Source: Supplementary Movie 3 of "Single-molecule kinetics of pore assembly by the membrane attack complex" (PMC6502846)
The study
The authors use time-lapse atomic force microscopy (AFM) to follow purified human complement proteins (C5b6, C7, C8, C9) as they assemble into membrane attack complex (MAC) pores on supported lipid bilayers on mica. There are no cells.

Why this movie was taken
It is a timing control. A bilayer of E. coli lipid extract was incubated with C5b6, C7 and C8 (together C5b-8) for 1 hour at 37 °C, much longer than usual; C9 was then added, with imaging reported at room temperature. Single panel, no fluorescence: colour is height, from dark brown (low) to white (high), with the flat bilayer as background. Each frame is scanned line by line, so horizontal streaks can be scanning noise or loose material. The printed clock (apparently h:min:s) runs from 00:00:00 to 00:45:46 over 20 frames; a "+ C9" label marks the addition. Yellow circles drawn on some frames are not explained in the available text. Scale bar length and height range are not stated there either.

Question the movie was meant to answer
When C9 is added after a long C5b-8 incubation, does anything change on the membrane, when, and at what pace?

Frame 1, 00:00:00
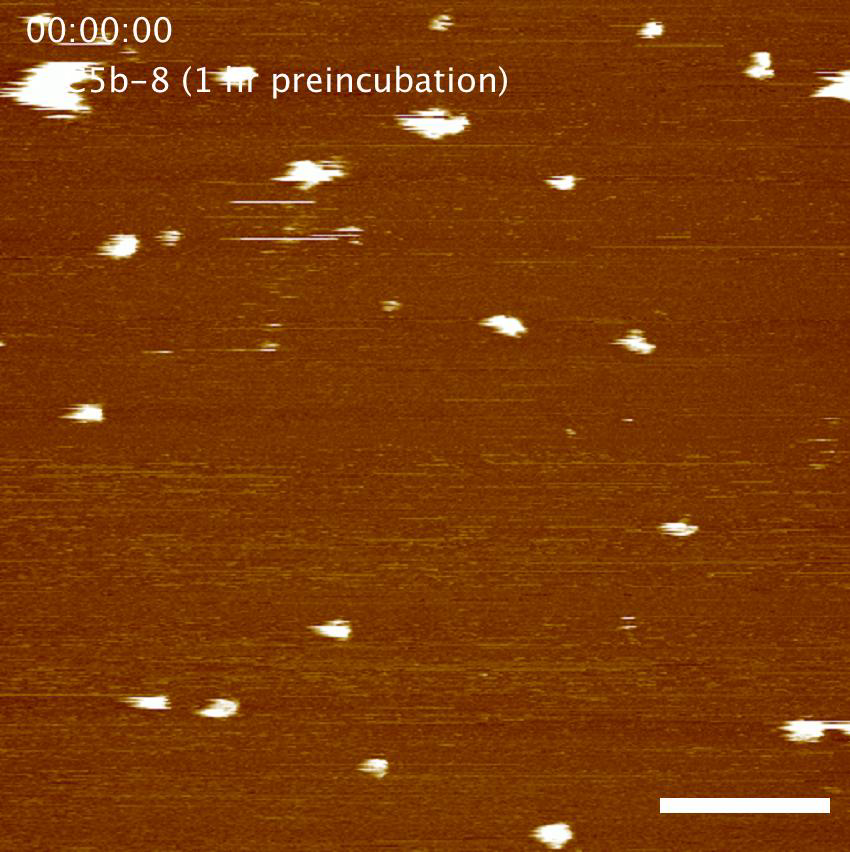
The membrane here is a supported bilayer of E. coli lipid that has spent an hour with C5b6, C7 and C8, so it should carry C5b-8, the assembly that primes it for pore formation but lacks the subunit that builds most of the pore wall. From other work, C7 binding makes C5b6 lipophilic and anchors it in lipid, C8 inserts the first β-hairpins, and C9 then adds sequentially, up to about 18 copies, each contributing hairpins to a giant β-barrel. The finished pore stands about 10 nm above the membrane, tall enough for AFM to register. The long preincubation gives C5b-8 time to assemble and settle, so any remaining delay after C9 arrives would point to C9 binding, insertion or polymerisation rather than slow formation of the precursor.

Before C9, the bilayer is mostly flat and shows no recognisable ring or arc. About twenty tall, irregular bodies are scattered over it; their varied sizes suggest clustered protein or lipid deposits rather than single complexes. Individual C5b-8 cannot be identified with confidence. Some may be diffusing too fast to be resolved, and the faint streaks could reflect such mobile protein, but scanning noise would look similar. This is the baseline for judging C9's effect.

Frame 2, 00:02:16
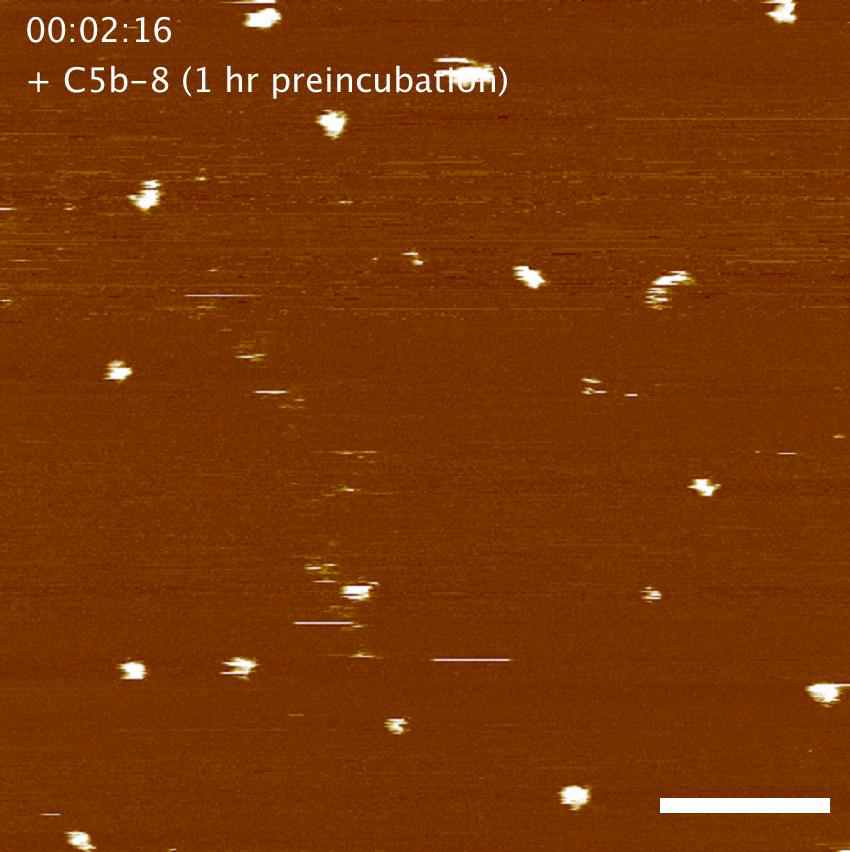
C5b-8 still shows no sign of building pores on its own: after another two minutes without C9, the bilayer is flat between the deposits and no ring has appeared. That fits C5b-8 lacking the subunit that polymerises into the wall. One deposit now looks bent, but it was already present as an irregular clump and its ragged, broken outline suggests distortion or reshaping during scanning, not a C9-type arc.

Most deposits keep their spacing, since the whole field has drifted together, so they are probably stuck to the membrane or the mica. A few are less firmly held: the largest and one smaller clump are gone from where the drift should have carried them, and another seems to have shifted relative to its neighbours. Loose attachment, perhaps with the tip pushing them, explains this better than pore assembly. The band of faint streaks has moved relative to the deposits, which makes scanning noise likelier than mobile C5b-8, though fast-diffusing complexes could still go unseen.

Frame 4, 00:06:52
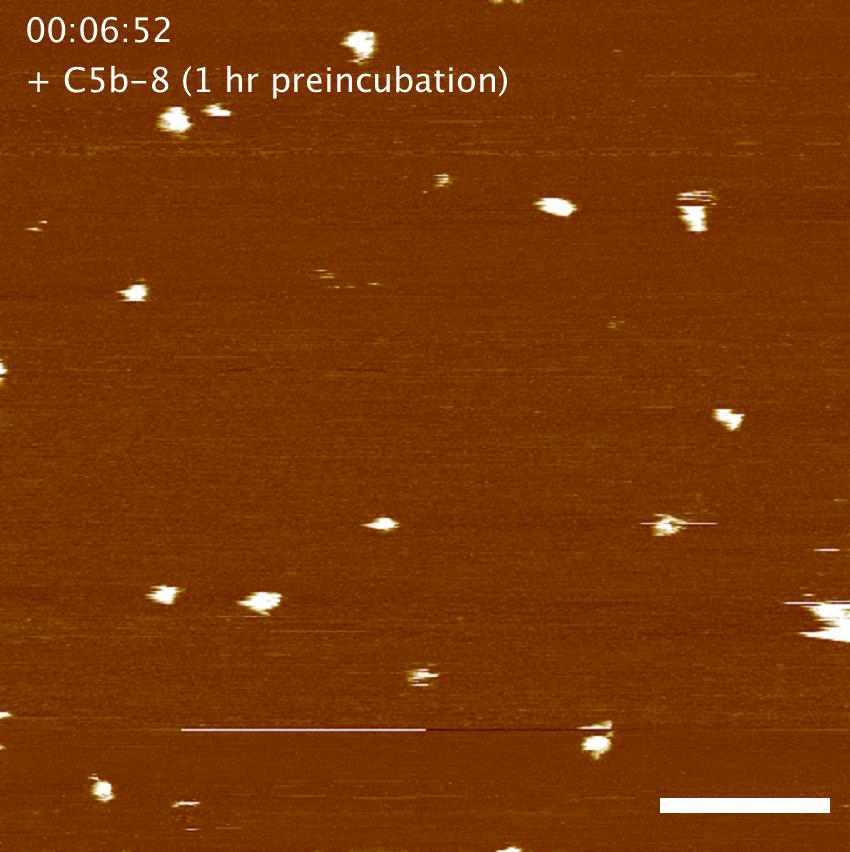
C5b-8 on this membrane has still not turned into anything pore-like after nearly seven minutes of imaging without C9, so the baseline holds: the bilayer between the deposits stays flat, with no stable ring or arc. The bent deposit has become a compact, streaky clump, which supports reading its earlier curve as distortion of loose protein or lipid rather than polymerised wall. The deposit with a dark notch, near the larger mass at the field's edge, is too ragged to call a ring, and its shape has changed from scan to scan.

Most deposits keep their mutual spacing as the field drifts, so they are probably fixed to the membrane or mica. A weak deposit has almost vanished, and short streaks strung across the bilayer have shifted and largely faded. These probably come from weakly bound clumps moving during scanning; their identity is unknown, and C5b-8 diffusing too fast to resolve remains possible.

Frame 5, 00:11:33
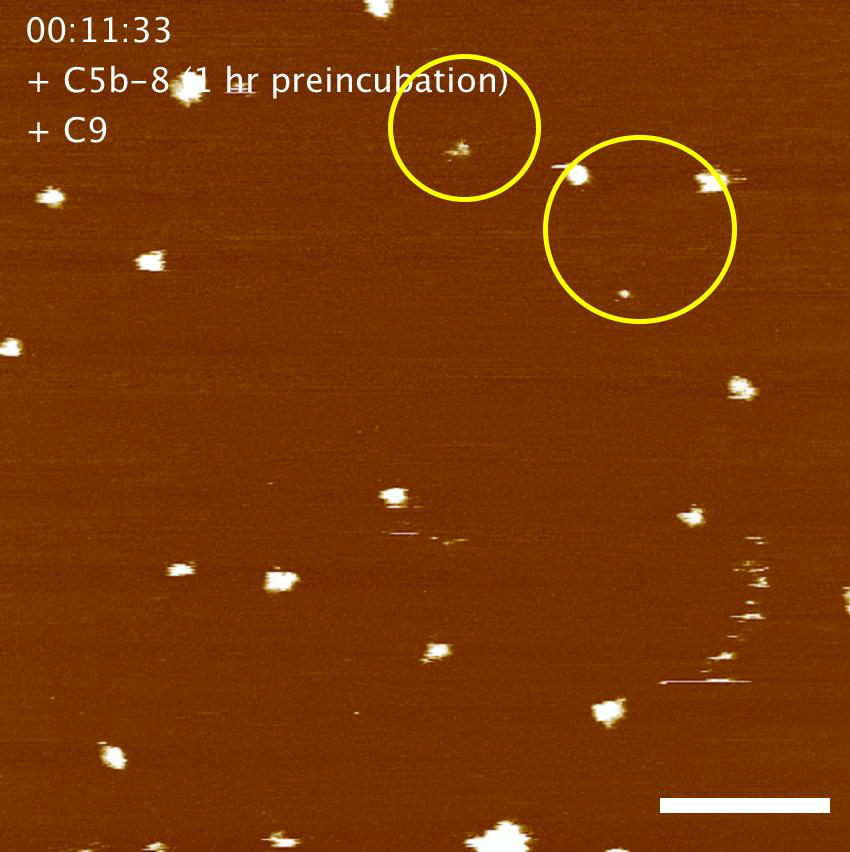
C9 is now present, having been added at some point in the interval of nearly five minutes since the previous frame, and a few weakly imaged bodies have already changed, although the membrane shows no ring, arc or convincing new pore. C5b-8 had an hour to form, so any lag from here could reflect C9 reaching, binding or inserting beside it; because the exact addition time is not shown, the delay cannot yet be measured.

The largest change lies outside the circles: a faint streaked feature near the opposite edge has become a compact clump covering about eight times its previous area. C9 joining a C5b-8 complex that was too mobile to resolve could do this, and so could loose protein that has stuck more firmly. The small spots inside both circles lie where the shared drift would carry weak features seen before C9. The upper one covers nearly twice its average area before C9; the lower one is sharper than in the previous scan, but no larger than in some earlier ones. Most deposits remain anchored, while a new broken diagonal trail probably records loose material moving during the scan rather than a growing C9 polymer.

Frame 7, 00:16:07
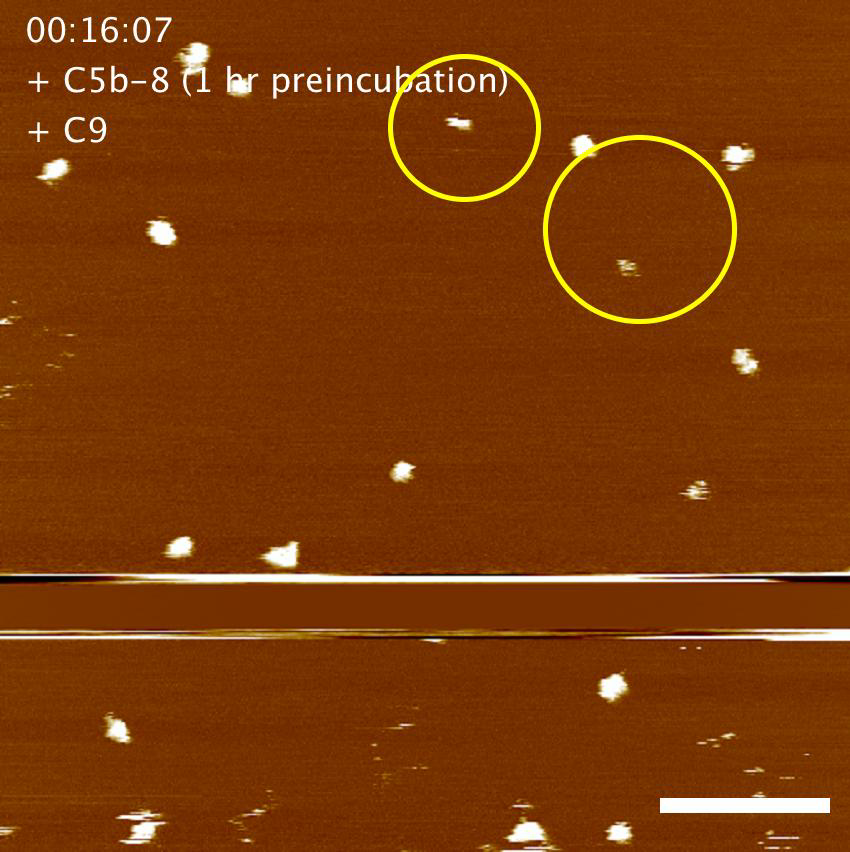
C9 has now been present for at least four and a half minutes, yet no pre-formed C5b-8 has visibly become a pore: no arc or ring stands out on the readable bilayer. If competent C5b-8 is present, the wait probably lies in C9 reaching, binding or inserting, with first C9 insertion a plausible slow step at room temperature. Few active precursors would also explain it.

The upper circled feature is still a short dash, but over two scans it has held about two and a half times its average area before C9, a larger gain than at most anchored deposits. Slow capture of C9 is possible there, as is firmer sticking. The lower one blurred and returned as a faint, streaky spot, which is too variable to call growth. From other work, inserted pores on supported bilayers are readily imaged whereas mobile, non-inserted ones are hard to resolve (PMC6376327), so a streaky body could be an uninserted complex or loose protein. Elsewhere, one edge deposit has broken into streaks and another has slipped relative to its neighbours, so some deposits are only weakly anchored. A strip of scan data was lost, so the deposit expected there cannot be called gone, and a pore there would be missed.

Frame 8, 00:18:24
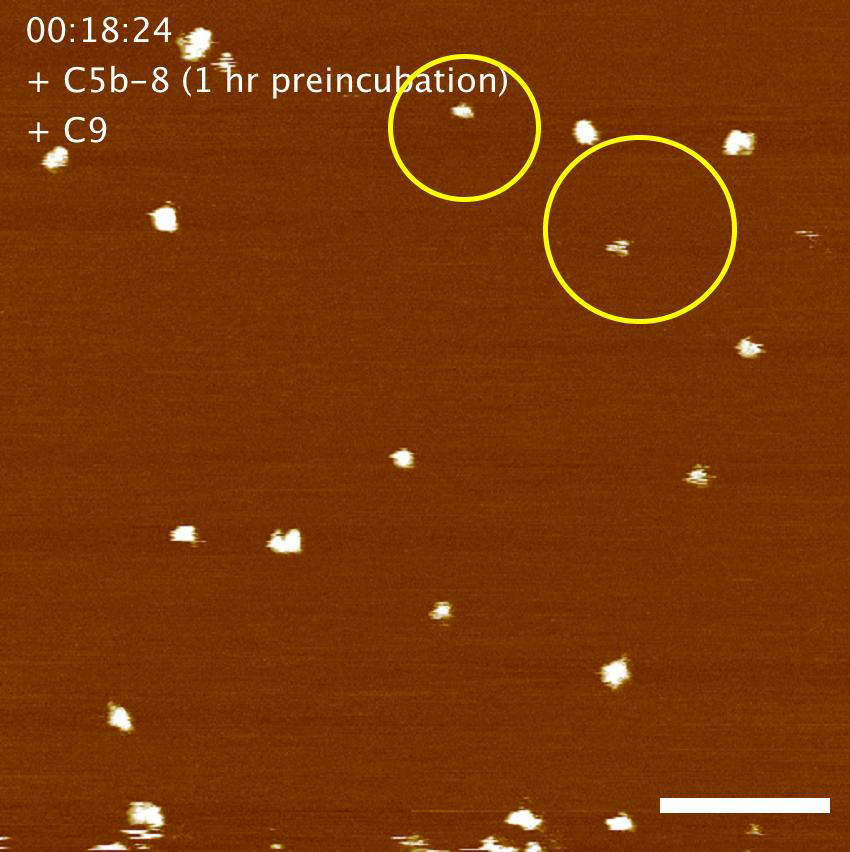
C9 has now been available for between about seven and eleven and a half minutes, and C5b-8 still has not produced a recognisable arc or ring. The lost strip has been scanned again and shows flat bilayer plus one ragged deposit, about where drift would carry the one hidden there, so no ring-shaped pore was missed. With an hour for C5b-8 to form, the wait still points to C9 binding or first insertion, or to few competent precursors.

The upper circled body keeps its place among the anchored deposits and is slightly more compact, too small a change to count as C9 addition. The lower one is streaked again and has slipped relative to its neighbours, as has a deposit near the top edge, so both are probably loosely held. The newly notched deposit was a solid clump before, and its uneven lobes suggest reshaping under the tip, not a polymerised wall. Several streak trails have vanished, as expected for transient loose material or scanning noise.

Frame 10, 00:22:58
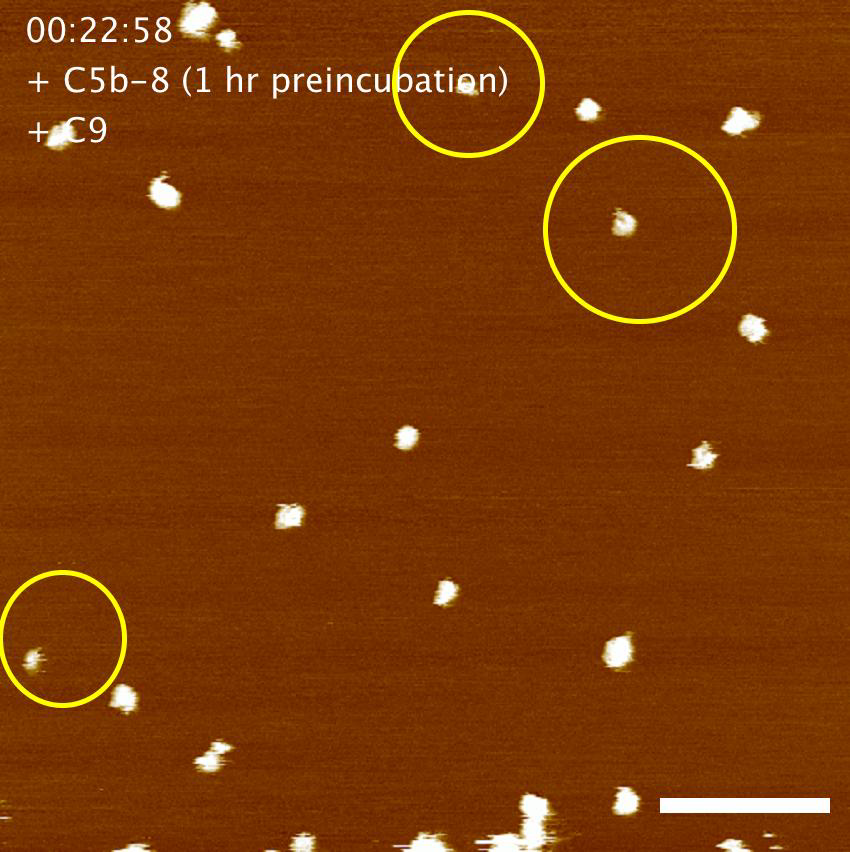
C9 may now be producing the first pore-like structure, between about 11 and 16 minutes after its addition. The body in the lower circle went from separate streaks to a compact spot, then to a larger, rounder patch with a dim centre open on one side. Unlike before, it holds its place among the anchored deposits. A growing C9 arc with a stable foothold in the membrane would look like this, but one scan cannot prove it, because other deposits also look less streaky and the earlier notched one has closed into a clump.

In the new third circle, a small faint body appeared on bilayer that was bare one scan earlier. It could be C9 adding to an unseen C5b-8, or a mobile clump settling. The second is a real possibility: a nearby deposit vanished, leaving a streak trail that ended where a two-lobed clump now sits, probably dragged by the tip. The label obscures the upper circled body.

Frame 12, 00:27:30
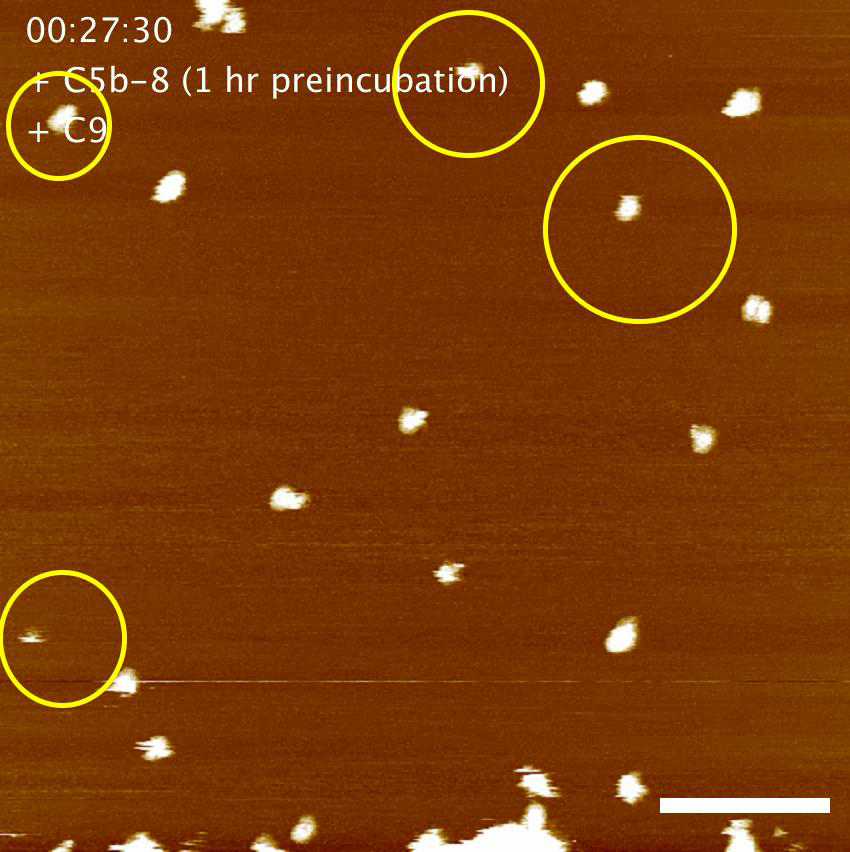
C9 has now been available for roughly 16 to 21 minutes, and the large-circle body has kept what it gained, though pore assembly still cannot be shown. The body covers about seven times its average area before C9, has not shrunk since 00:22:58 and keeps its place among the anchored deposits, so it is probably well attached. Its dim, open centre is no longer clear and it now looks like a filled clump. That does not count against a pore: in the same study's 30 °C movie, unmistakable rings lose their visible lumen in some scans and regain it later, as the tip's resolution varies. Equally, an opening seen in one scan cannot prove a C9 arc, and one anchored deposit shows a passing cleft here.

The faint body in the third circle has thinned from a patch to a short streak, the opposite of C9 adding step by step, so a loosely held body or a poorly tracked, partial complex fits better. The newly circled body was already present and is partly hidden by the label, so it is not a new arrival.

The two-lobed clump has shifted sideways relative to its neighbours after smearing, so it is weakly bound and probably pushed by the tip.

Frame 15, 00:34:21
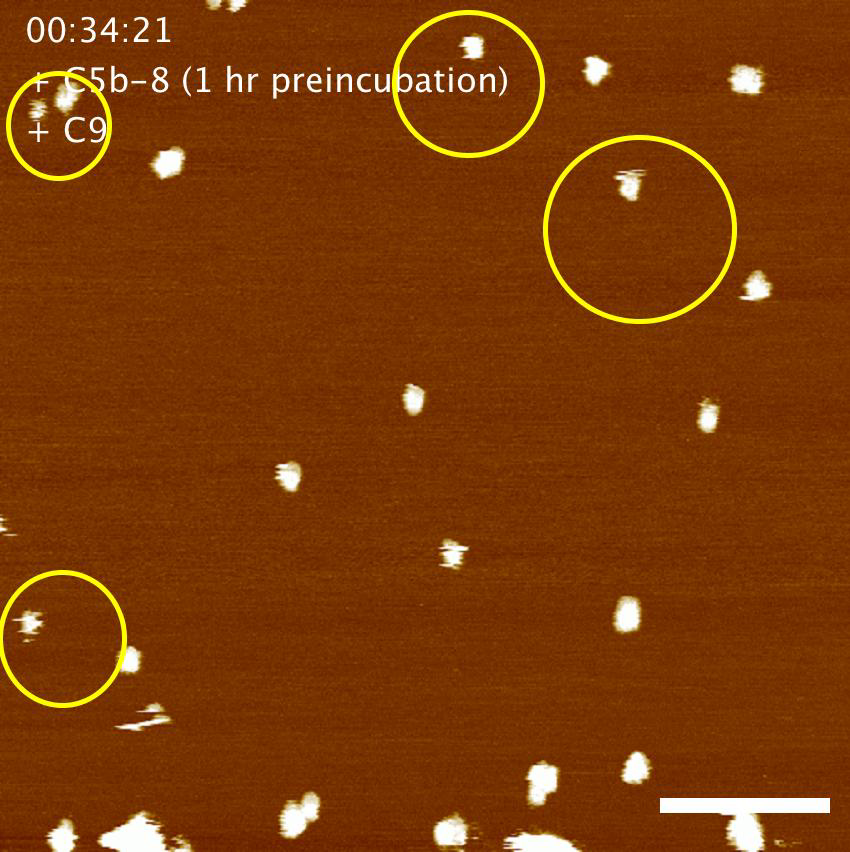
C9 may be adding to further membrane-bound complexes, about 23 to 27 minutes after it arrived, but no arc or ring confirms it. The body in the lower-left circle stayed a thin streak until about 00:29:47, then roughly tripled in area over two scans into a ragged clump at nearly the same place relative to its neighbours. The body in the top-middle circle, clear of the label again, is compact and covers about five times its average area before C9.

In the upper-left circle, a faint companion has appeared beside the existing body. Its site was bare at 00:29:47 and occupied at 00:32:04 and now; the label covers too little of the site to have hidden it. That circle, which I treated as marking an existing body, probably marks this newcomer.

If these are assembling complexes, an hour of C5b-8 preincubation has not removed the delay, which fits slow C9 binding or first insertion. Captured loose protein could look the same: the deposit below the lower-left circle has broken into separate streaks, and anchored deposits also fluctuate in size. The large-circle body is streaked along one edge and shows no clear lumen, but it has kept its gained area.

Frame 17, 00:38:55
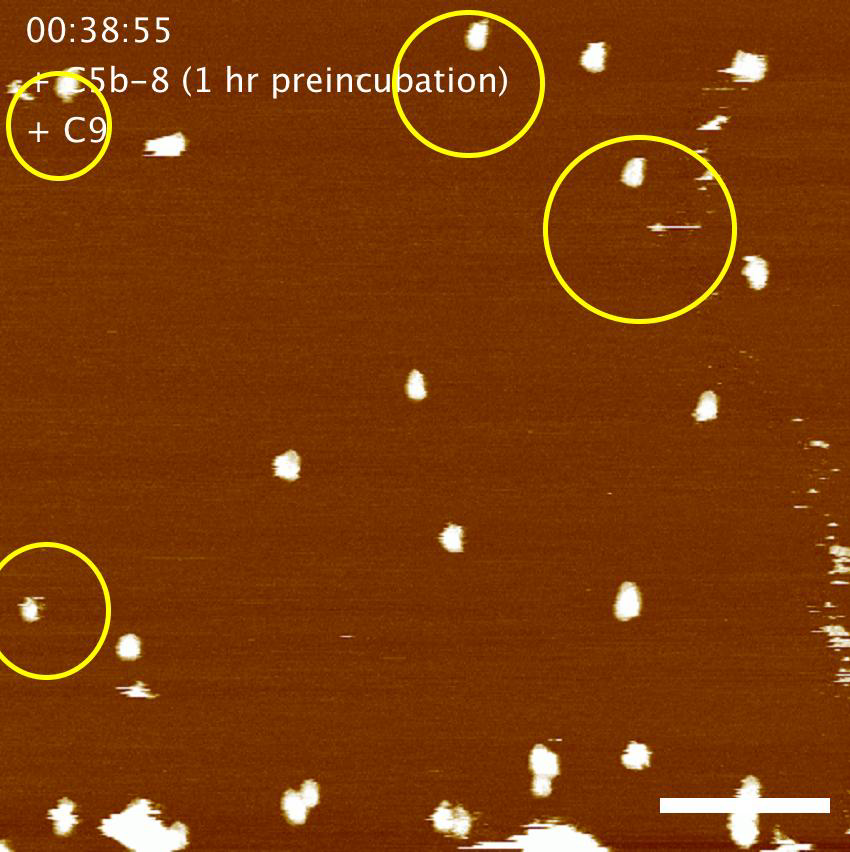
C9 has now been present for about 27 to 32 minutes, and a few bodies are settling into stable, well-attached forms, but still no arc or ring shows a pore. The lower-left circled body gathers from ragged streaks into a compact clump and keeps its place among the anchored deposits. The large-circle candidate, streaked until 00:36:38, is now a smooth oval, and the top-middle body has filled out slightly. C9 adding to an inserted C5b-8 could firm up a complex this way. Uncircled deposits also sharpen, however, so steadier tip tracking or firmer sticking explains it equally well.

The upper-left companion has slipped away from its neighbour, which weakens my earlier suggestion that it was an assembling complex. The new trail from the top-right deposit to the far edge, absent one scan earlier, is probably loose material pushed by the tip. The dash in the large circle's bare bilayer spans too few scan lines to count as an arrival.

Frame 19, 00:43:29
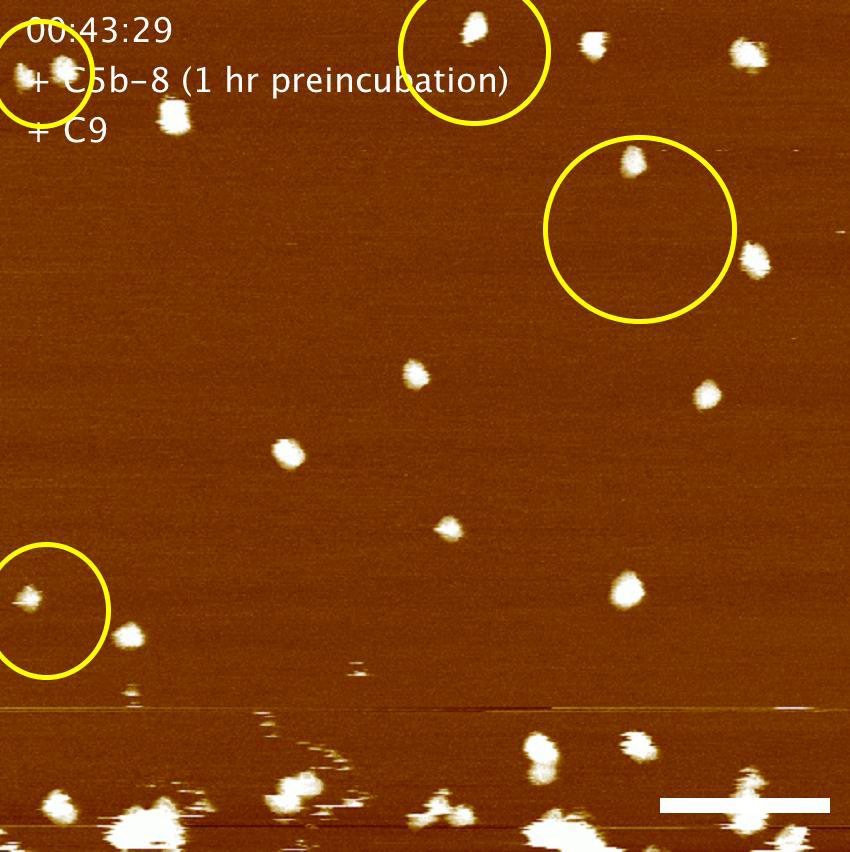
C9 has now been available for about 32 to 37 minutes, and the circled bodies are no longer gaining on their neighbours; none shows an arc or open ring. Over the last two scans the top-middle, large-circle and lower-left bodies have widened by 11 to 17%, within the range of the uncircled anchored deposits, so better sticking or tracking, or a blunter tip, is enough to explain it. A pore whose ring has closed stops taking up C9, so a plateau is what completed complexes would show, but stalled complexes or firmly stuck protein would show it too.

The upper-left companion has firmed from streaks into a compact body. It still sits nearly half again as far from its neighbour as when it first appeared, so its earlier slip was real and it has since held near the new place. A mobile complex captured by C9 could settle this way, as could loose protein that has stuck.

Loose material is still moving: the streaky body below the lower-left circle has almost gone, the far-edge trail has vanished, and a new trail ends at a reshaped two-lobed clump near the lower edge, probably dragged by the tip.

